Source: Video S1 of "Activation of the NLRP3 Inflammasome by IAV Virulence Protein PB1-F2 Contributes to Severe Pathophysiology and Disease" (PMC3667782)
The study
The authors ask whether PB1-F2, a virulence protein of influenza A virus, affects the NLRP3 inflammasome and inflammation, using mice, mouse macrophages and human blood cells.

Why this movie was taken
To follow peptide and inflammasome adaptor in living cells. Immortalized NLRP3-deficient mouse macrophages, given back NLRP3 and carrying cerulean-tagged ASC (blue, shows where ASC is), are treated with PB1-F2 C-terminal peptide from the PR8 strain labelled with pHrodo (red, much brighter in acidic surroundings). ASC gathered into a compact speck is the usual marker of an assembled inflammasome. Single panel; maximum projection of 6 confocal planes. The caption gives one image every 6 min for 3.5 h; the printed clock advances about 1 s per frame and seems to be only a frame counter. Scale bar 10 µm.

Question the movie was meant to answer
Do the red peptide signal and the distribution of blue ASC change in the treated cells over time, and if so, when and where?

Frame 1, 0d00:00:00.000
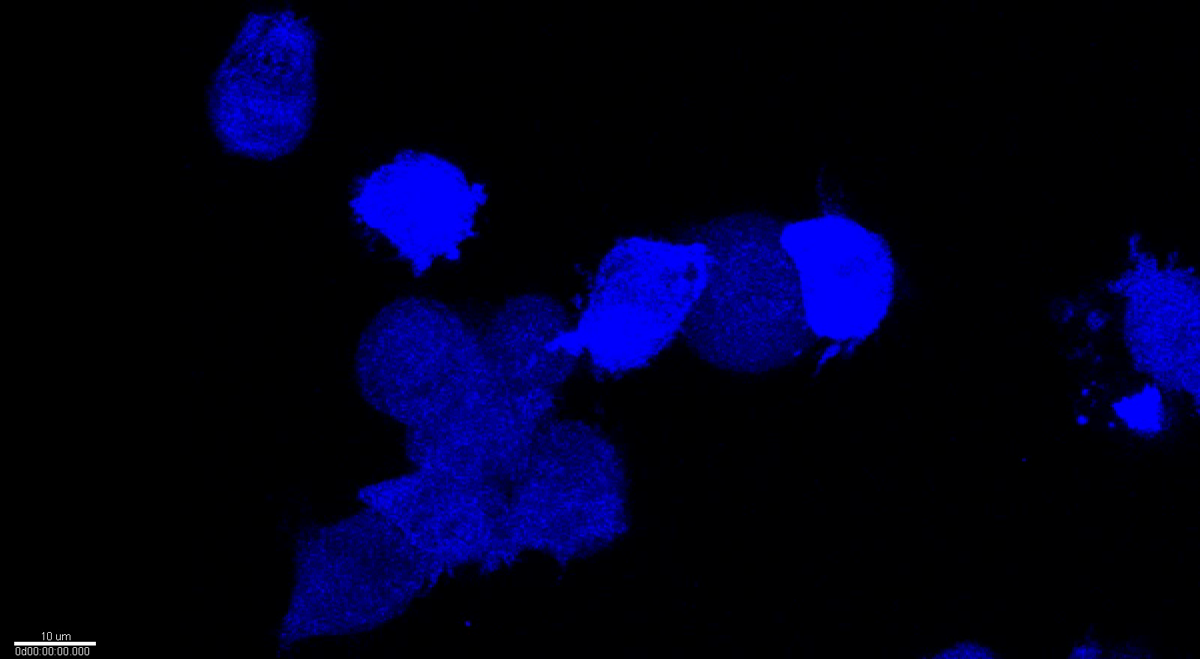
Most of these macrophages are at rest: the inflammasome adaptor ASC is dispersed through each cell, and no acidified peptide is detectable yet. From other work, NLRP3 is a cytosolic sensor that responds to disturbances such as potassium loss or lysosomal damage. Once active, it seeds ASC into filaments that condense into a single speck of about a micrometre (PMC4917984), where caspase-1 is activated to mature IL-1β and trigger pyroptosis. Here NLRP3 has been restored to deficient cells, so that route should be available.

ASC-cerulean fills the cell bodies diffusely, with no convincing speck in the dimmer cells. Its level varies widely from cell to cell, probably reflecting uneven expression, and the brightest cells are saturated enough to hide a small speck. One exception lies beside a peripheral cell: a dense, angular ASC body of 5–6 µm, with small satellites and rounded, ring-like ASC-positive bodies around it and no diffuse pool of its own. It is probably what remains of a macrophage that condensed its ASC and died before any acidified peptide appeared, although a detached fragment of a highly expressing cell is possible. Some compact ASC therefore cannot be credited to the peptide. Small ASC-free holes in one bright cell and in the cell farthest from the cluster are probably vacuoles or endosomes. Ruffled edges and short protrusions suggest active membranes.

The peptide's pHrodo is dim at neutral pH, so its absence means that little peptide has reached acidic compartments, not that none is present. The experiment now asks whether peptide uptake and acidification precede ASC's collapse within the same cell.

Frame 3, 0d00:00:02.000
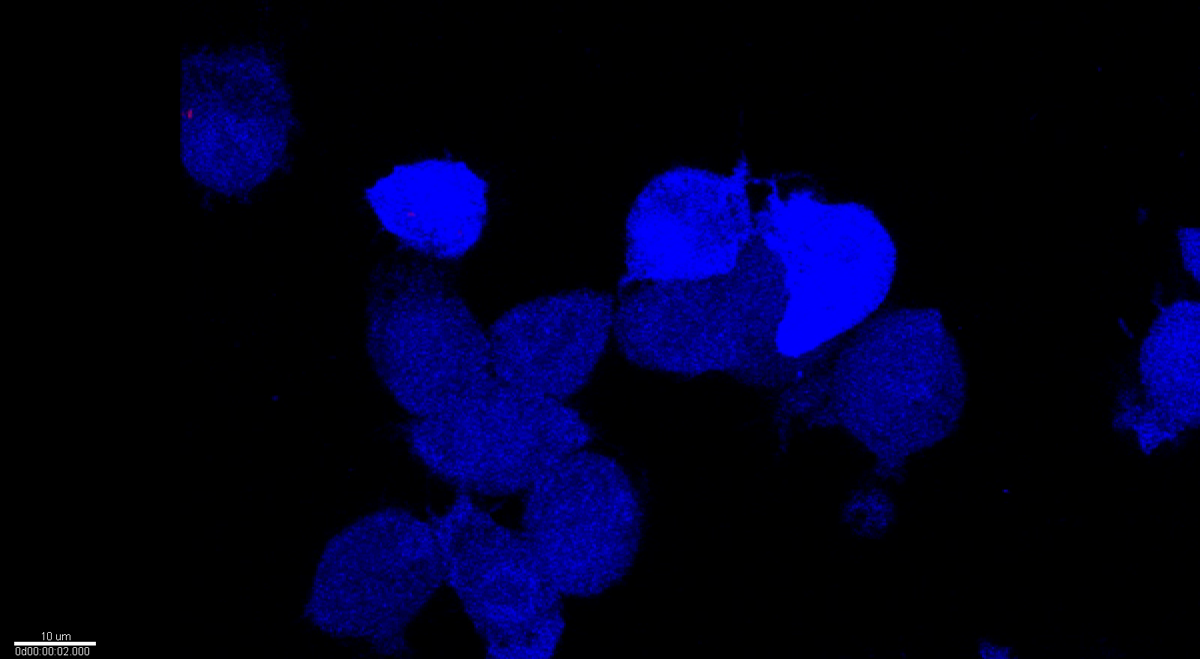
The first acidified peptide now appears at the macrophages, while ASC stays dispersed, so no inflammasome assembly is evident. pHrodo first lit as a few puncta outside any ASC-visible cell. These are probably peptide aggregates, concentrated enough to show despite dim dye, or peptide inside cells without detectable ASC. Now a small spot overlies the outlying cell and fainter ones overlie the bright cell nearby, consistent with early endocytosis and acidification. A maximum projection cannot exclude peptide stuck to the surface.

The dim cells retain even, grainy ASC. A tiny ASC dot near the thin margin of the newly visible dim cell is more likely a fragment or protrusion, because that cell's diffuse pool is not depleted.

The macrophages have spread and rearranged, loosening the cluster, which fits active motility. The outlying cell has moved up against the limit of the recorded area, which cuts it straight, so part of its ASC may lie out of view.

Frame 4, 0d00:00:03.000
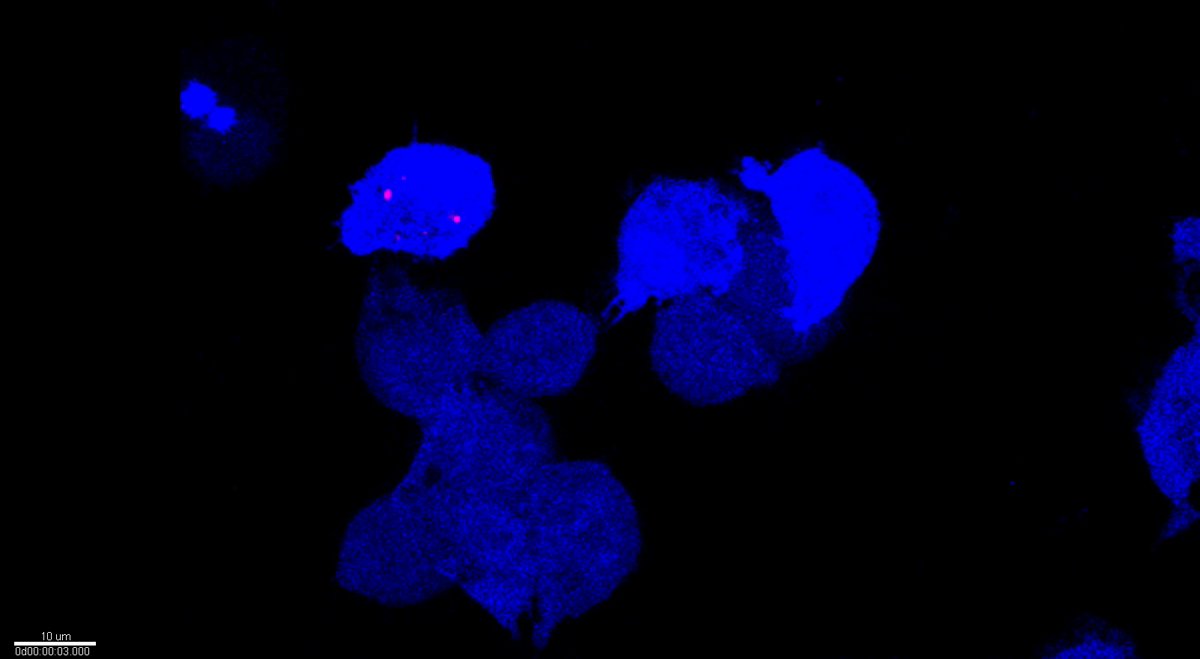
The outlying macrophage has most likely assembled its inflammasome. Within one interval, about 6 min by the caption, its diffuse ASC fell to a faint ghost while two touching, intensely bright ASC bodies appeared inside its outline. That joint loss and gain is what recruitment of the soluble pool into a speck predicts, and it argues against a fragment drifting in. At roughly 3–4 µm each, the bodies exceed a usual speck, perhaps because of abundant tagged ASC, saturation or two nucleation sites.

They formed beside the earlier peptide spot, which is no longer visible. Lysosomal rupture would neutralize pHrodo and could trigger NLRP3, but the spot may simply have left the imaged volume.

The bright neighbour now carries stronger pHrodo puncta, supporting continued uptake and acidification, yet its ASC stays dispersed, so acidified peptide does not immediately cause collapse. The dim cell at the cluster's far side has vanished without a speck. It was in view for only one frame and does not reappear nearby in a wider view of the same culture, so a loosely attached cell that passed through the imaged planes is likelier than lysis.

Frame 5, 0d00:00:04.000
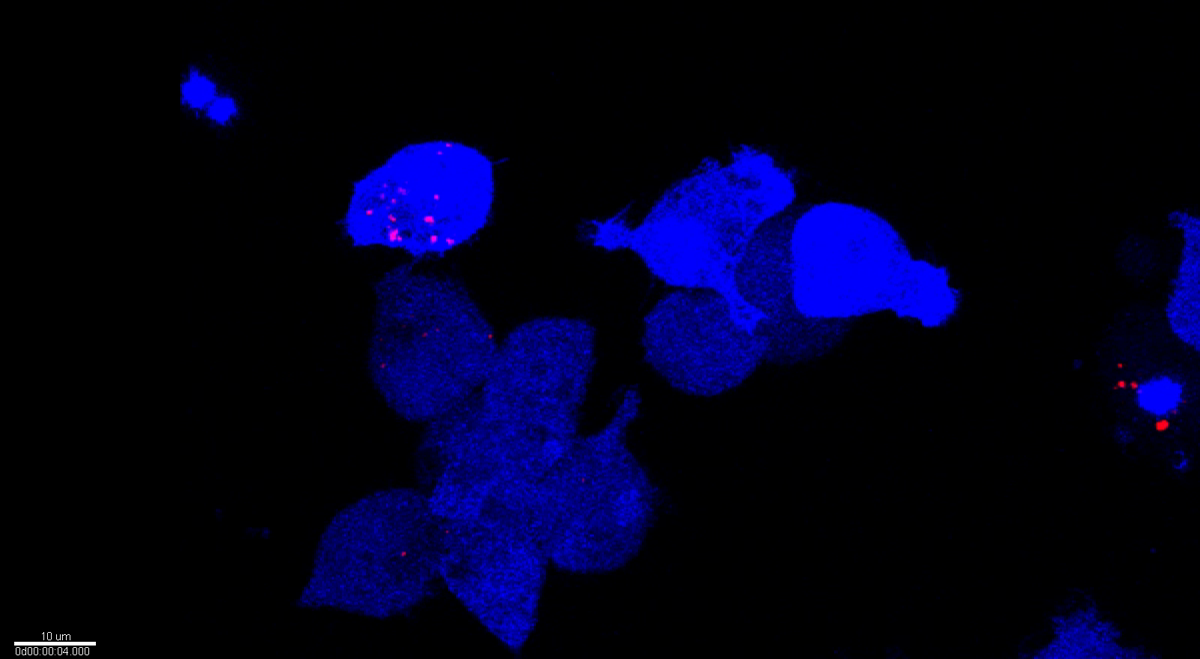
A second macrophage, at the edge of the field opposite the first responder, has most likely assembled its inflammasome. Its diffuse ASC has dropped to a faint ghost around one intensely bright body, roughly 5 µm across, while an adjacent cell keeps dispersed ASC. Strong pHrodo puncta now sit beside the body. They were not detectable there one interval earlier, so the order of acidification and collapse is unresolved. Their persistence argues against wholesale loss of acidic compartments in this cell, though a few leaking lysosomes remain possible.

In the first responder, the ASC bodies persist but the ghost has almost gone. The remaining soluble ASC was probably recruited or leaked through a permeabilized membrane, as in pyroptosis, which these markers cannot confirm.

Uptake is spreading: the bright neighbour holds many more puncta, and several dim cells show their first faint ones, all with ASC still diffuse. Visible peptide load alone therefore does not set the timing of assembly. The brightest pair, without clear puncta, keeps extending protrusions.

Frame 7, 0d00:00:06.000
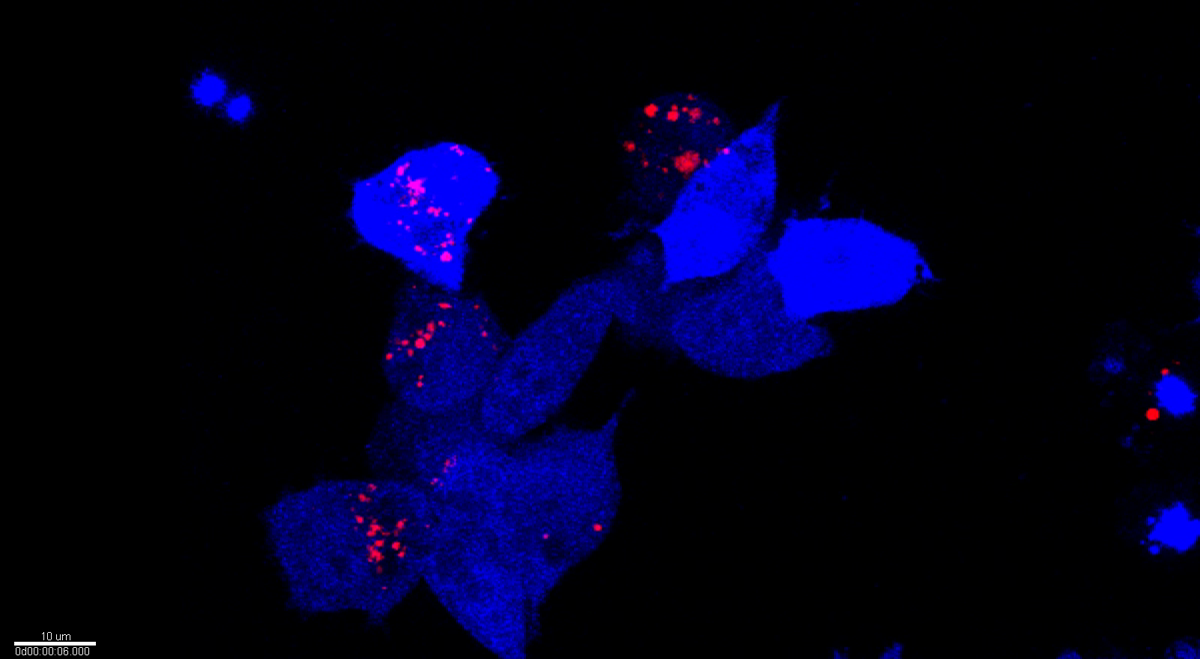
Peptide uptake is now outpacing inflammasome assembly. Over about 12 min by the caption, the bright neighbour and several dim macrophages gain many acidified pHrodo puncta, yet their ASC stays dispersed. One dim cell goes from a single spot to roughly twenty, gathered in one region, as expected if endosomes mature and move inward toward lysosomes. These cells hold more visible peptide than either responder did at collapse, so assembly probably needs a further step, such as lysosomal damage or ion flux, that varies between cells.

A macrophage with barely detectable ASC has appeared behind the brightest pair, carrying large puncta; low expression, or earlier ASC loss, could explain its faintness.

Near the second responder, a second compact ASC body of about 5.5 µm, with small satellites, has come into view. It is not a new assembly: a wider view of the same culture shows it to be the dense body present before any acidified peptide, carried back in from just outside the field. The neighbour with dispersed ASC has moved out of this field and survives there with its ASC still diffuse. The responders' ASC bodies persist, showing that they are stable, while their cells' soluble ASC has not recovered.

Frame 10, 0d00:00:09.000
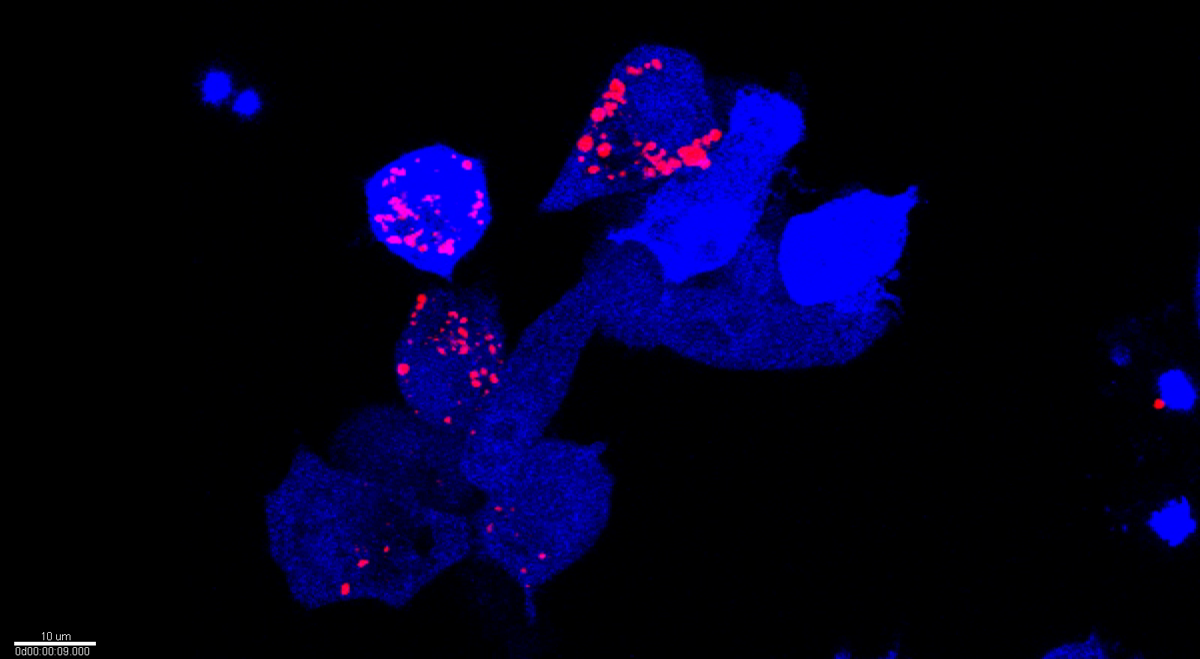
Over about 18 min by the caption, no further macrophage visibly assembles an inflammasome, though peptide handling now diverges between cells. The cell behind the brightest pair carries enlarged, clustered pHrodo bodies, probably fusing or crowding late endosomes and lysosomes, packed around a peptide-free round region that is probably its nucleus. Its ASC has become plainly visible and diffuse, so low signal there did not mean earlier ASC loss; more likely the cell has moved further into the imaged planes. The bright neighbour and the dim cell below it also gain puncta without ASC collapse.

The most peripheral dim cell instead falls progressively from about twenty puncta to a few. Lysosomal neutralization or leakage, degradation, export or movement out of the planes could explain this; its still-dispersed ASC shows no response so far. The large cell beside it nearly vanishes within the last interval without a visible speck, so departure or lysis remains unresolved.

Both responders' ASC bodies persist, and fewer puncta remain beside the second's.

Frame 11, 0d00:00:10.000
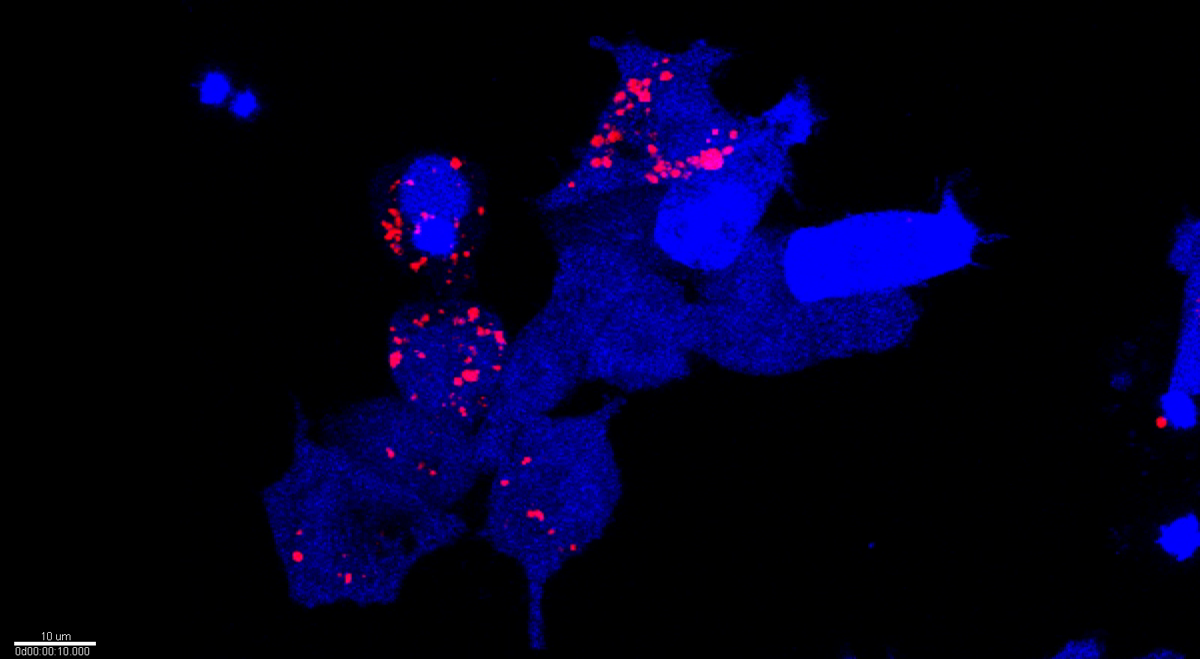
The bright, peptide-laden macrophage has most likely assembled its inflammasome within this interval, about 6 min by the caption. Its cell-filling ASC has fallen to a faint ghost around two touching dense bodies, roughly 8 and 5 µm across. Both are far larger than a usual speck. High expression and saturation could enlarge them, or the larger, grainier one may be ASC retained in the nucleus beside a true aggregate.

This cell gives the clearest sequence so far: acidified peptide was visible roughly 45 min before ASC collapsed, as expected if a slow build-up ends in a switch-like, self-propagating assembly. Many pHrodo puncta persist around the bodies, so most acidic compartments survived; leakage from a few could still have been the trigger.

The macrophage with enlarged peptide bodies and the dim cell below the new responder keep diffuse ASC, so peptide load still does not predict timing. The brightest macrophage elongates, still motile.

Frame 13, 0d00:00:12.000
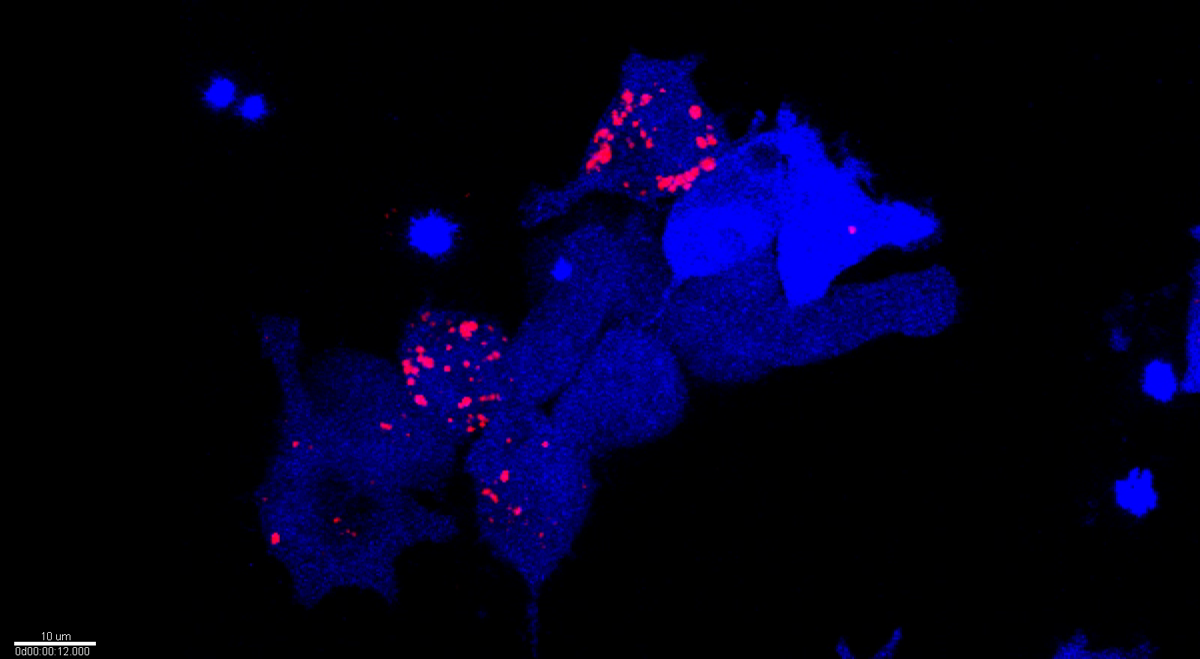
The third responder has completed ASC's collapse and then lost its acidified peptide. By about 6 min, one spiky ASC body of about 5–6 µm replaces the two, the cytoplasmic ghost is gone, and only about three faint pHrodo puncta remain of some twenty. The grainier body was therefore probably nuclear ASC, later recruited or leaked. My earlier inference that acidic compartments survived held only briefly: most puncta vanished after assembly began, so bulk loss of acidity looks like a consequence, perhaps of pyroptotic membrane failure, although limited earlier leakage could still have triggered it. Detachment of the dying cell's remains is another explanation.

By about 12 min, a compact ASC body of about 2.7 µm lies over overlapping dim cells inside the cluster, without obvious peptide puncta. The diffuse ASC of the cells around it is as bright as before, so it is probably a drifting remnant or fragment, and not a new assembly drawing on a cell's soluble pool.

The heavily loaded macrophages still keep ASC diffuse. The brightest cell gains one clear punctum while spreading and ruffling, so it remains active.

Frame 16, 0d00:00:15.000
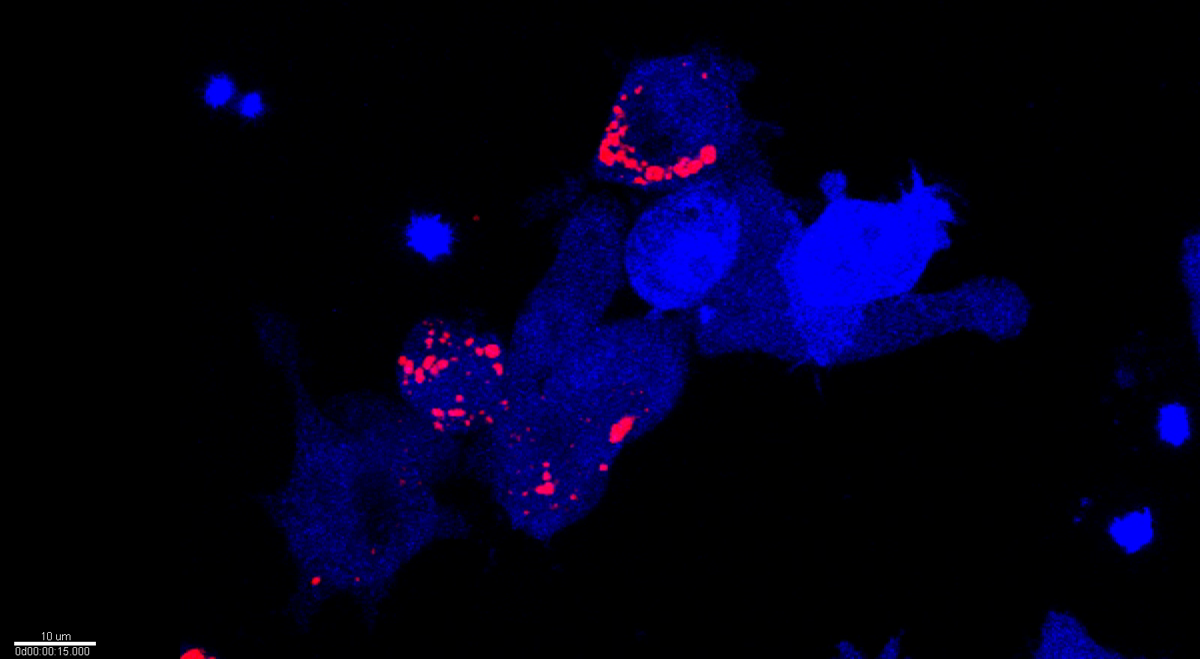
No new inflammasome assembly is evident over about 18 min by the caption, while surviving macrophages keep concentrating peptide. In the heavily loaded cell beside the bright pair, scattered pHrodo puncta gather into a crescent around a probable nucleus. This suggests that late endosomes and lysosomes are clustering, perhaps fusing, yet its ASC stays diffuse. A previously unloaded dim cell goes from a faint spot to an elongated acidified body of roughly 3 µm, through either vesicle clustering or acidification of an engulfed aggregate.

The less bright member of the pair retracts its processes and rounds up. Its ASC remains dispersed, brighter over the probable nucleus, so rounding alone is not evidence of assembly or death. The brightest cell loses its lone punctum.

The compact ASC body inside the cluster is gone within one interval, as expected of a passing remnant. By the end a similar body of about 2 µm lies at the rounded cell's margin, perhaps the same remnant, since no nearby cell has lost its diffuse ASC. The responders' bodies persist.

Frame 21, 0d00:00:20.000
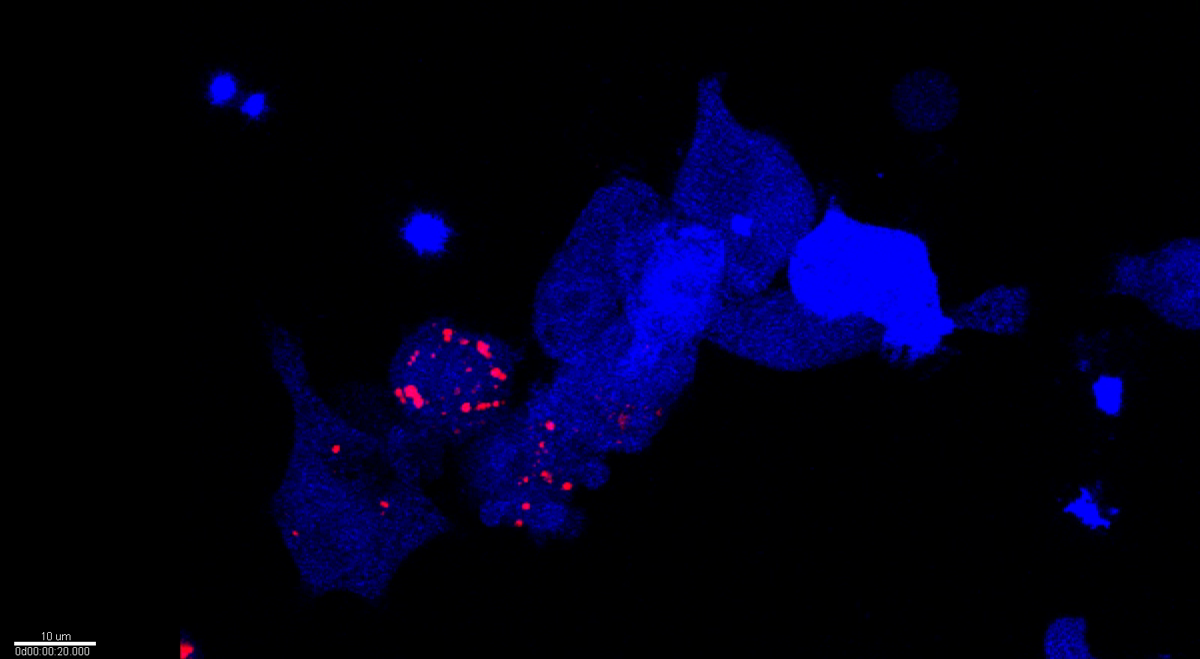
No macrophage clearly assembles a new inflammasome over about 30 min by the caption, and heavy peptide loading ends differently between cells. The macrophage with the acidified crescent loses its compact outline, then vanishes within one interval, peptide and diffuse ASC together and without a visible speck. Detachment or movement out of the planes seems likeliest; ASC-independent lysis is possible.

The large acidified body in the dim cell is replaced by small scattered puncta while ASC stays dispersed. The vesicles may have split or dispersed, leaked or been neutralized. That cell's far end has now become lobed, through retraction or early blebbing.

A compact ASC body of about 2.5 µm overlies the dim cell between the bright pair, whose diffuse pool is undiminished. It is therefore probably an engulfed or overlying fragment, or possibly early assembly.

The rounded member of the pair spreads again, confirming that its rounding was reversible. The responders' ASC bodies persist, one becoming more ragged.

